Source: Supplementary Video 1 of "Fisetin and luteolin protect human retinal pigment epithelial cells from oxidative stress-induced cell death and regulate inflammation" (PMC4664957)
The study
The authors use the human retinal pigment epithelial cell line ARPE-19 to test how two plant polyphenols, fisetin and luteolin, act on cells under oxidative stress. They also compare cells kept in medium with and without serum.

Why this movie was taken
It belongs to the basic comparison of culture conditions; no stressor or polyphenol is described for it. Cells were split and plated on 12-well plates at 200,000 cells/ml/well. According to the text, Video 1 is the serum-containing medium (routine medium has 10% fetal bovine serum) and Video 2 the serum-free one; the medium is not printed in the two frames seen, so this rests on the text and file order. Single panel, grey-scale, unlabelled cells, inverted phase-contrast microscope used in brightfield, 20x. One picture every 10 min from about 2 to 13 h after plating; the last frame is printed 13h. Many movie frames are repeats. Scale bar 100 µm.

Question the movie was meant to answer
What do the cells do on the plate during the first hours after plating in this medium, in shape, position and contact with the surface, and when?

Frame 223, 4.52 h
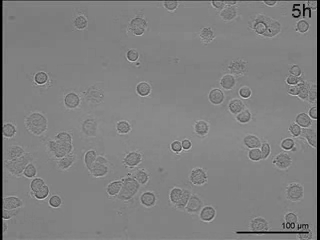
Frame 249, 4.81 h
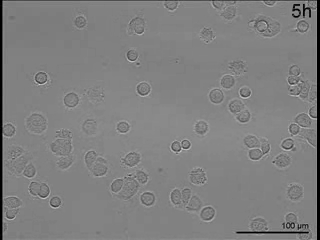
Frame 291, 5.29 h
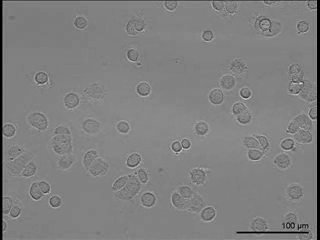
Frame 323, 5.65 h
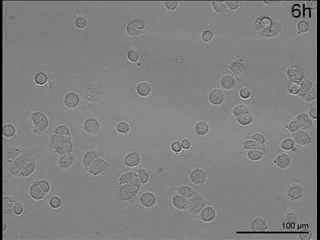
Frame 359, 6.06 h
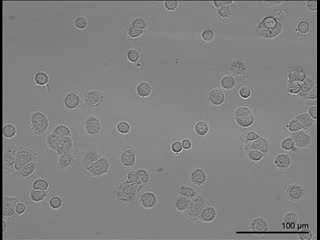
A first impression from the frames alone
Several isolated cells stop blebbing or fringing at about the same time, near 6.7-7.3 h. Seen: the isolated cell below centre is fringed around 2.5-3.3 h, smooth around 3.5-4.2 h, fringed again around 4.5-6.4 h, then smooth from about 7 h to the end. The lower-right cell and the upper fringed cell also lose their fringes around 6.7-7.1 h. Bouts lasting one to two hours are much longer than the minutes-long life of a single bleb, and these cells do not touch. Inference: a slow cell-wide contractility state, perhaps recovery from detachment or a shared change in medium, may switch off probing. It coincides with the start of lasting spreading in groups.

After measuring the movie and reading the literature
Single cells fringe in bouts; stops not synchronised
After plating in serum, five of 24 retinal cells followed went from a smooth round outline to a fringed one and back, in bouts of about half an hour to two and a half hours, and fringed cells stopped at scattered times rather than together near 7 h.

Cells freed by trypsin often bubble or ruffle at the edge before they spread. The question was whether several isolated retinal pigment epithelial cells stop doing so together near 7 h, which would suggest a shared signal. They do not, on this evidence: of nine fringed cells with a scored final stop, three stop at 6.6-7.2 h and six earlier, from 2.2 to about 5.1 h. Three that close is what random times give (p between 0.22 and 0.86 for the 0.6 h window, depending on choices). Widely spread stops were the first reader's own refutation condition.

The bouts themselves are real. I reduced the movie to its 65 unique pictures, removed drift and made strips of 24 cells. Five went smooth, fringed, smooth again. The cell below centre did so twice, at 2.3-3.2 h and 4.4 to about 6.4 h; the lower-right cell at 4.6-7.0 h; another fringed in just four pictures, 4.2-4.8 h. The upper cell became smoother near 7.2 h as it began to spread.

I then scored 92 shuffled, normalised crops without labels. All 19 from assigned bouts were called fringed, against 1 of 49 other crops in this movie and 0 of 24 in the serum-free one; five were ambiguous. I had seen the strips and cells are recognisable, so this is only partly blind. The one extra call, cell L at 4.75 h, makes its stop uncertain. An edge-roughness index rises in all five cells but breaks up or stretches some bouts, and it crosses threshold in some cells that look smooth.

Image sharpness declines slowly, but a fixed speck shows no step at 7 h, and blur cannot make one cell's fringe vanish, return and vanish. After about 9 h absence of fringes cannot be trusted.

Two tempting extensions fail. Cells look fainter during bouts, but their ring radius hardly changes, so flattening is not shown. And 0 of 12 serum-free cells had a bout, but this does not differ significantly from 5 of 24 (p=0.11), with one field each.

What drives the bouts is untested: 10-min pictures cannot separate blebs, filopodia and ruffles, and contractility and adhesion were not measured.

The source paper reports faster spreading in serum and, in what I read, no fringes; its supplementary figures were not available. Transient blebbing after plating is known (PMC6414319; PMC4773234). What remains is a modest variant: longer, repeatable bouts in a few lone ARPE-19 cells.

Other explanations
1. Shared switch-off near 7 h (medium, temperature, time since detachment). For: A, B and C stop within about 0.6 h. Against: 6 of 9 stop earlier, D has small late protrusions, p=0.22-0.86 across choices. About 7%. Medium and temperature logs are not available. A slow decline of fringing with time is not excluded.
2. Loss of focus or compression hides fringes. For: sharpness declines through the movie. Against: A goes smooth-fringed twice before 7 h, the speck shows no step at 7 h, M's bout lies away from refresh frames, D's late protrusions are resolved. About 10% for the 7 h stops; after about 9 h absence of fringes cannot be read.
3. Apoptotic blebbing. Against: A, B, D and M remain intact to 13 h; no death marker. About 3%.
4. Common onset near 4.2-4.6 h (A, B, I, M). Seen post hoc; the tightest onset cluster is the early one (2.3-2.7 h, p=0.02, biased by recording from 2 h). No claim.

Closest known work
Nearest: PMC6414319 (opened, passages). Same: freshly plated cells bleb dynamically, stop one by one, then attach and spread; 10-30% of other cell types bleb too. Differs: human stem cells, mostly first hour, second-scale imaging; no smooth-fringed-smooth bouts in the passages read. Left as new: only the repeatable, up to 2.4 h bouts in lone ARPE-19 cells 2-7 h after plating.
PMC4773234 (opened, passages): mesenchymal precursors show only blebs on initial seeding; cites Norman et al. 2011 on endothelial spreading (not opened).
PMC2561063 (opened, passages): ROCK1 and blebbing in breast cancer cells. PMC5562711 (opened, passages): ROCK-1 blebbing of retinal pigment epithelium in diabetes, not plating.
PMC9016622 (search opening only): thrombin induces blebbing.

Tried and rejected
Edge-roughness index on 16 main and 10 other-movie cells: confounded by contacts, debris tails, spreading or tracking loss in C, E, N, O, X, T, b, d, f, l. It also crosses threshold in some cells I called smooth by eye: F one picture, L 5.1 h, T 30% of pictures, H 8%, and in Video 2 a 5%, e 8%, g 2%, h 12%, d 28% (contact/spreading). J, K, c and j never cross. Scan tests: no clustering of stops for windows 0.4-0.8 h. Serum difference: not significant. Flattening: contrast for, radius against. Literature searches for intermittent or serum-dependent blebbing gave no matching case.

